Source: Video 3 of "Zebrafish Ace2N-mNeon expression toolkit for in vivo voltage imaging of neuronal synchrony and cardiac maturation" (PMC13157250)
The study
The authors express the fluorescent voltage indicator Ace2N-mNeon in zebrafish embryos under different promoters and test it for imaging electrical activity in living neurons and heart.

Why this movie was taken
It is a control made at the end of a heart voltage-imaging session. A living Casper embryo, 48 hours post-fertilization by the file order, carries cmlc2:Ace2N-mNeon (cardiomyocytes; mosaic, membrane-targeted). It was incubated for 4 h with 100 µM para-aminoblebbistatin, given to inhibit contraction, and mounted in agarose. The methods describe blue illumination at 10 mW/mm² (480/30 nm) for 10 s at the end of each session. Single grey panel, widefield fluorescence; brighter means more fluorescence. At this age the heart has an atrium and a ventricle, but neither is labelled in the frames. Frame interval and playback speed are not stated for this movie, and no clock is printed. About half of the 800 frames are duplicates. Scale bar 25 µm.

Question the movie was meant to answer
What does the drug-treated heart do mechanically during blue-light exposure, and when and where does any change occur?

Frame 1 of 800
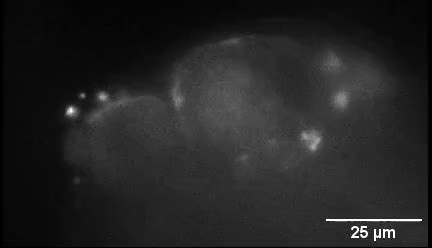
The system is a two-day-old zebrafish heart, in which an atrium fills a ventricle through the atrioventricular canal. Normally a pacemaker at the inflow end starts each action potential, which spreads from cell to cell through gap junctions. Calcium then enters, and myosin pulls on actin to shorten the wall. Para-aminoblebbistatin blocks the last step by holding myosin II in a weakly bound state, so excitation can in principle continue without a beat. In other work, blue light inactivates blebbistatin itself, while the para-amino derivative is more photostable. The exposure therefore tests whether myosin stays inhibited or contraction returns.

The heart appears here as two rounded, open domes meeting at a notch, probably the two chambers, though I cannot tell which is which. Membrane-targeted Ace2N-mNeon brightens parts of the walls, most clearly beside the notch and along the smaller dome, where the thin myocardium is seen edge-on. The few intense spots fit mosaic cardiomyocytes with high expression, although some, especially those outside the smaller dome, could be autofluorescent cells. The rounded walls fit relaxed muscle, but a beating heart paused in diastole would look similar, so one frame cannot show that contraction is blocked.

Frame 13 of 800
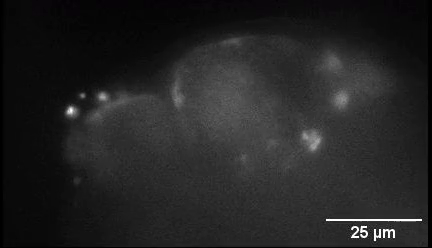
The myocardium stays mechanically quiet over this stretch. The walls beside the notch and over both domes keep their position and curvature, and the bright cells keep their spacing, so neither chamber visibly shortens, fills or tugs on the other. This is what myosin held off actin by para-aminoblebbistatin should look like, but it is not yet proof. A heart of this age typically beats about two to three times per second, and with the frame interval unknown, these few frames may cover less than one cycle.

The still walls also say nothing about whether action potentials continue. Ace2N-mNeon dims when the membrane depolarizes, but the faint softening of signal inside the larger dome and along the smaller dome's rim is no larger than compression and noise would produce, so I would not read it as a voltage change or as bleaching.

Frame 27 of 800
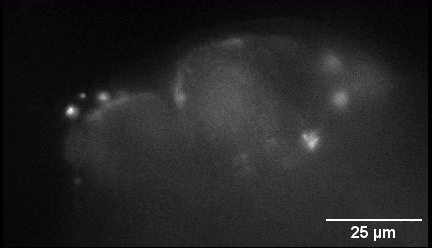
The larger chamber now draws in from both sides, as in a weak contraction. The far-side cardiomyocyte cluster moves about half a micrometre toward the notch and becomes more compact from about frame 19. The labelled wall beside the notch follows from about frame 23, moving about half a micrometre inward to meet it. A second bright spot on the far side shifts first, near frame 17, so the movement runs across the chamber from the far side to the notch. The smaller dome responds the opposite way: its rim bulges outward by about 0.3–0.4 µm over the same frames. The spots outside it stay put, which argues against whole-embryo drift.

Myosin that escapes para-aminoblebbistatin could pull this wall in, and the smaller dome may be taking up displaced blood or being tugged by its neighbour. Passive displacement by muscle outside the imaged plane, or tilting through focus, could contribute. One inward movement without a return is not yet a beat, and whether the block was incomplete from the start or has weakened cannot be told here.

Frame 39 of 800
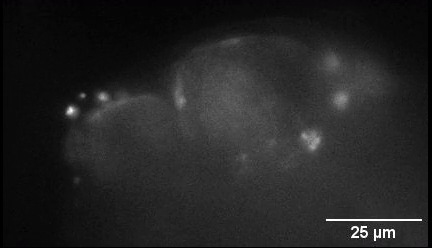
The larger chamber begins to relax, far side first, so the movement is a contraction-like event and not a slow creep. The far-side cardiomyocyte cluster loosens and moves back outward by about 0.4 µm between frames 31 and 39. The smaller dome's rim sinks back inward by about as much, in step with it. The labelled wall beside the notch lags: its upper part keeps moving inward until about frame 37, reaching some 0.8 µm from rest, while its middle is already turning back. The wall's bright lower end slides up to about 0.8 µm deeper toward the junction between the chambers, and a faint continuation appears below it. The spots outside the smaller dome stay put, so the change remains local.

A delayed, longer pull at the notch could mean that weak excitation-driven contraction reaches this wall last, or that blood pressure and connected tissue move it passively after the far side. Rotation slightly through focus could explain the wall's new lower stretch. The amplitude is small, so para-aminoblebbistatin probably still limits force, but photoinactivation is not established either way.

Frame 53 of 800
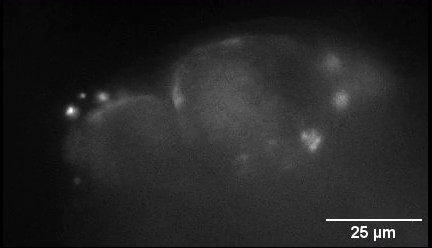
The larger chamber finishes relaxing: its labelled wall beside the notch moves back outward by about half to three quarters of a micrometre, regains its convex bow and is at its resting position by about frame 51. The return is gradual at first and faster in the second half of the interval, while the faint continuation below the wall fades. The far-side cardiomyocyte cluster and the smaller dome's rim had already come back and now nearly hold their places, so the notch wall is the last part to recover.

One whole inward and outward cycle is now visible, with the far side leading and the notch wall following in both directions. That fits a weak twitch and relaxation, with a few myosin heads escaping para-aminoblebbistatin and then releasing actin, letting the elastic wall rebound. The wall could also be passively following blood pressure or muscle outside the focal plane, or tilting through focus. One cycle does not establish rhythm, and I see no emptying of either chamber. Repetition would support a heartbeat; growing amplitude would favour contraction returning under light.

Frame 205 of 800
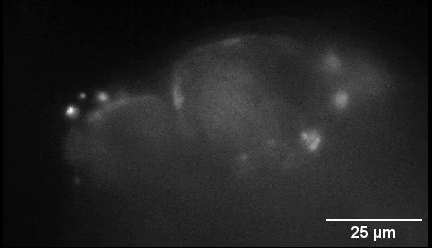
The heart is beating weakly: the larger chamber repeats the same inward and outward movement three more times, about every 51 to 52 movie frames. Each time the far-side cardiomyocyte cluster draws in by a little over half a micrometre, and about three frames later the labelled wall beside the notch slides inward by about 0.7 µm and straightens, then returns to its outward bow. The smaller dome moves too, in counterphase: its rim bulges outward by about 0.4–0.5 µm while the far side is drawn in and sinks back before the notch wall does.

Repetition favours pacemaker-driven contraction, with calcium release recruiting the few myosin heads that para-aminoblebbistatin leaves active. The smaller dome may be filling passively or being tugged, so I cannot say that every moving wall contracts.

The excursion is no larger than in the first cycle and the resting position is unchanged, so light has not visibly strengthened contraction over this stretch. The motion was already present when the recording began. An incomplete block fits, and so does inhibition lost during light given earlier in the session. Neither chamber visibly empties, and wall motion alone does not report voltage.

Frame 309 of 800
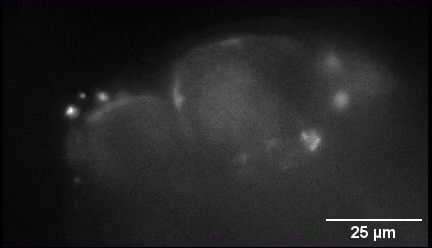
The heart keeps the same weak rhythm, so the light has not visibly released much myosin from inhibition by now. In the latest cycle the larger chamber's labelled notch wall starts bowed outward, straightens and slides inward by about 0.7–0.9 µm, and has almost returned by the end. It is still slightly slim, which is a phase difference and not a lasting change. The smaller dome's rim again bulges outward by about half a micrometre during the inward pull and then settles back.

The far-side cardiomyocyte cluster again becomes compact and moves toward the notch just before the wall moves in, then loosens first. This repeats the order seen in earlier cycles and makes random focus drift unlikely. A weak contraction spreading across the chamber could produce that delay, but so could passive pulling through connected tissue.

If these 800 frames span the 10 s exposure, a cycle of about 51 frames takes about 0.64 s, or roughly 93 beats per minute. Untreated embryos of this age beat at about 137 per minute [PMC13262856], and para-aminoblebbistatin slows the heart in other work [PMC11118826], so the rate is plausible. Pacing continues with little force.

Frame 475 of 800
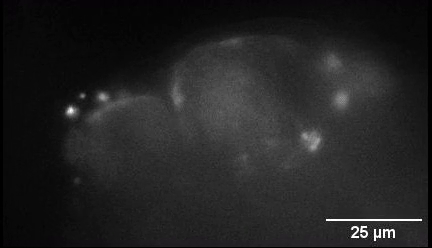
The heart stays in nearly the same mechanical state: a weak, regular rhythm that light has neither stopped nor strongly reinforced. The larger chamber's notch wall again starts bowed outward, straightens and moves inward by about 0.7–0.9 µm, then is back at its bow by the end. Successive cycles remain 51 to 53 frames apart, so whatever paces this motion keeps a steady rate.

The far-side cardiomyocyte cluster draws in about three frames before the wall and loosens while the wall is still straight. The smaller dome's rim bulges outward by about 0.6 µm with the cluster and falls back with it. This order recurs with a stable delay, which fits conducted weak contraction or passive transfer of force and blood between the parts, and motion alone cannot separate them.

Neither chamber visibly empties. The inward movements of cluster and wall are at most about 5% larger than at the start, too little to judge alone. A strong release of myosin from para-aminoblebbistatin would show as a larger excursion, so most of the inhibition present at the start of the recording probably remains.

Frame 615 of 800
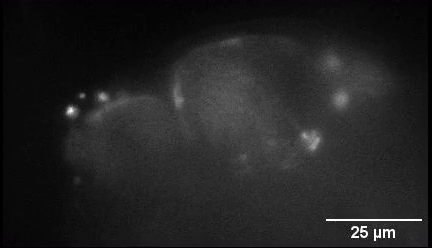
The heart continues its weak rhythm, and its movements are now slightly stronger than early in the recording. The far-side cardiomyocyte cluster draws in and compacts, the larger chamber's notch wall follows about three frames later, and the cluster loosens while the wall is still in. The wall is furthest in around frame 603 and has nearly recovered its outward position at the end, so its longer, slimmer shape now belongs to late relaxation. The smaller dome's rim bulges outward by about half to two thirds of a micrometre with each inward pull of the far side.

The inward movements of both the wall and the cluster have grown by roughly a tenth since the first cycles, and the rim's bulge has grown too. A slow loss of para-aminoblebbistatin's hold on myosin under light would do this, but so could drug leaving the tissue or warming, and without an unexposed heart I cannot choose. The unchanged order and roughly 51-frame period show that pacing and mechanical coupling persist, without slowing from light damage. Neither chamber visibly empties, so any recovery of force is small.

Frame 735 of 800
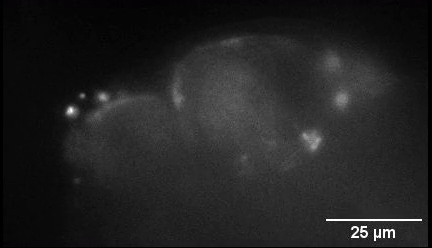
The heart nears the end of the movie still beating weakly, with slightly larger movements than at the start and no sudden change. Over the latest cycle the larger chamber's notch wall moves inward from its outward bow by about 0.8–0.9 µm, straightens, then bows out again by the end. The far-side cardiomyocyte cluster leads it inward by about three frames and has loosened by the time the wall recoils. The smaller dome's rim bulges outward by about half to two thirds of a micrometre in step with the cluster, so the order of all the sites is preserved.

Period and resting outline are unchanged, and no lasting cramp suggests damaged muscle. The excursions of wall, cluster and rim are together more than a tenth above their early values. This gradual rise fits a little more myosin becoming free, perhaps as light inactivates some drug, but it is far from strong contraction. The heart may also have received light earlier in the session, so the weak beating seen from the outset could itself be restored contraction. An initially incomplete block would look the same. Passive pulling from muscle outside the focal plane remains possible.

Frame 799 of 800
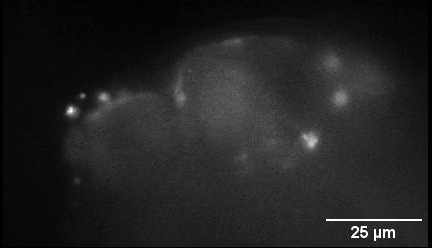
The larger chamber completes one more weak beat and is in the middle of the next as the movie ends. The far-side cardiomyocyte cluster draws in and compacts, its notch wall slides inward about three frames later, and both relax. About 51 frames later the cluster is compact again and the wall is in by more than half a micrometre. The cluster moves about 0.65 µm toward the notch and the wall up to about 0.8–1 µm the other way. Because the wall is furthest in after the cluster has begun to recover, the chamber narrows by somewhat over a micrometre at most. Opposed movement favours weak contraction over sideways drift, though tilting through focus could still contribute.

The smaller dome's rim is pushed outward again at the same moment, by about half a micrometre, so the smaller dome expands slightly or is tugged while the larger chamber narrows. Over the recording there is no abrupt onset and no arrest: the heart beats weakly from the first cycle, at a constant period, and its excursions grow by roughly 15–20%. That modest rise is compatible with light slowly releasing myosin from para-aminoblebbistatin but does not prove it without pre-light or unexposed controls.

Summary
In the zebrafish heart a pacemaker triggers action potentials, calcium entry follows, and myosin then shortens the wall. Para-aminoblebbistatin should block that last step. Here the heart beats weakly and regularly from the first cycle to the end. The far-side cardiomyocyte cluster moves about 0.6 µm toward the notch and compacts around frame 26, and the notch wall follows about three frames later, sliding 0.7–0.9 µm inward before recoiling by frame 51. The larger chamber therefore narrows by about a micrometre. The smaller dome's rim moves too, bulging outward by about half a micrometre as the far side is drawn in. The kymograph through the cluster shows 16 compactions, about 51 frames apart, the last near frame 796. Each lasts about a quarter of the cycle, while the notch wall stays in for nearly half. The period is constant and the resting outline nearly so, but the excursions of cluster and notch wall grow by roughly 15–20%. Neither chamber visibly empties. If the movie spans 10 s, the rate is about 1.55 per second, below the 137 beats per minute of untreated embryos at this age [PMC13262856] and in line with the slowing seen with this drug elsewhere [PMC11118826]. Distances rely on the printed scale bar.

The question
The movie answers this partly. Mechanically, the larger chamber contracts weakly and rhythmically at its far side and notch wall, and the smaller dome's rim moves outward in counterphase. The first event starts near frame 17 and the rhythm continues to frame 799; frames 39, 205, 615 and 799 show different phases. There is no onset within the recording, only a gradual rise in strength. The authors title the movie as restoration of contractions by blue light. Beating that is present from the first cycle fits restoration by light given before the recording, and the slow rise fits more of it during the recording, but an initially incomplete block, drug leaving the tissue or warming would look similar. In the authors' companion movie at 102 hours the excursions more than double under light, whereas a 4-day heart they call quiescent stays almost still while its signal pulses faintly. The drug is photostable in solution at 480 nm [PMC4886532], so light inactivation in the embryo needs its own test. Passive pulling and tilting through focus may contribute, and the timing in seconds is unknown.

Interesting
First, the sites move in a fixed order: a far-side spot about 4–5 frames before the cluster, and the notch wall about three frames after it, with the same order on relaxation. This could be weak contraction conducted across the chamber, or delayed passive pulling. I am confident of the order and unsure of the cause. Calcium imaging at both sites, with known frame times, would test it.

Second, the smaller dome's rim bulges outward while the larger chamber is drawn in. It may be filling with displaced blood, or be tugged by its neighbour; the nearly still spots outside it rule out whole-embryo drift. I am fairly sure of the movement and unsure of the cause. Light-sheet volumes with chamber markers and tracked blood cells would separate these.

Third, the cluster's signal along the sampled line brightens by roughly a fifth at each compaction, yet the signal summed over the whole cluster rises by only about 2%. Depolarization dims Ace-based indicators [PMC6828731], so the brightening is mostly movement and concentration of the labelled membrane. Even weak residual motion could distort voltage traces. A voltage-insensitive membrane fluorophore in the same cells, or a contraction-deficient *tnnt2a* morphant, would test this.

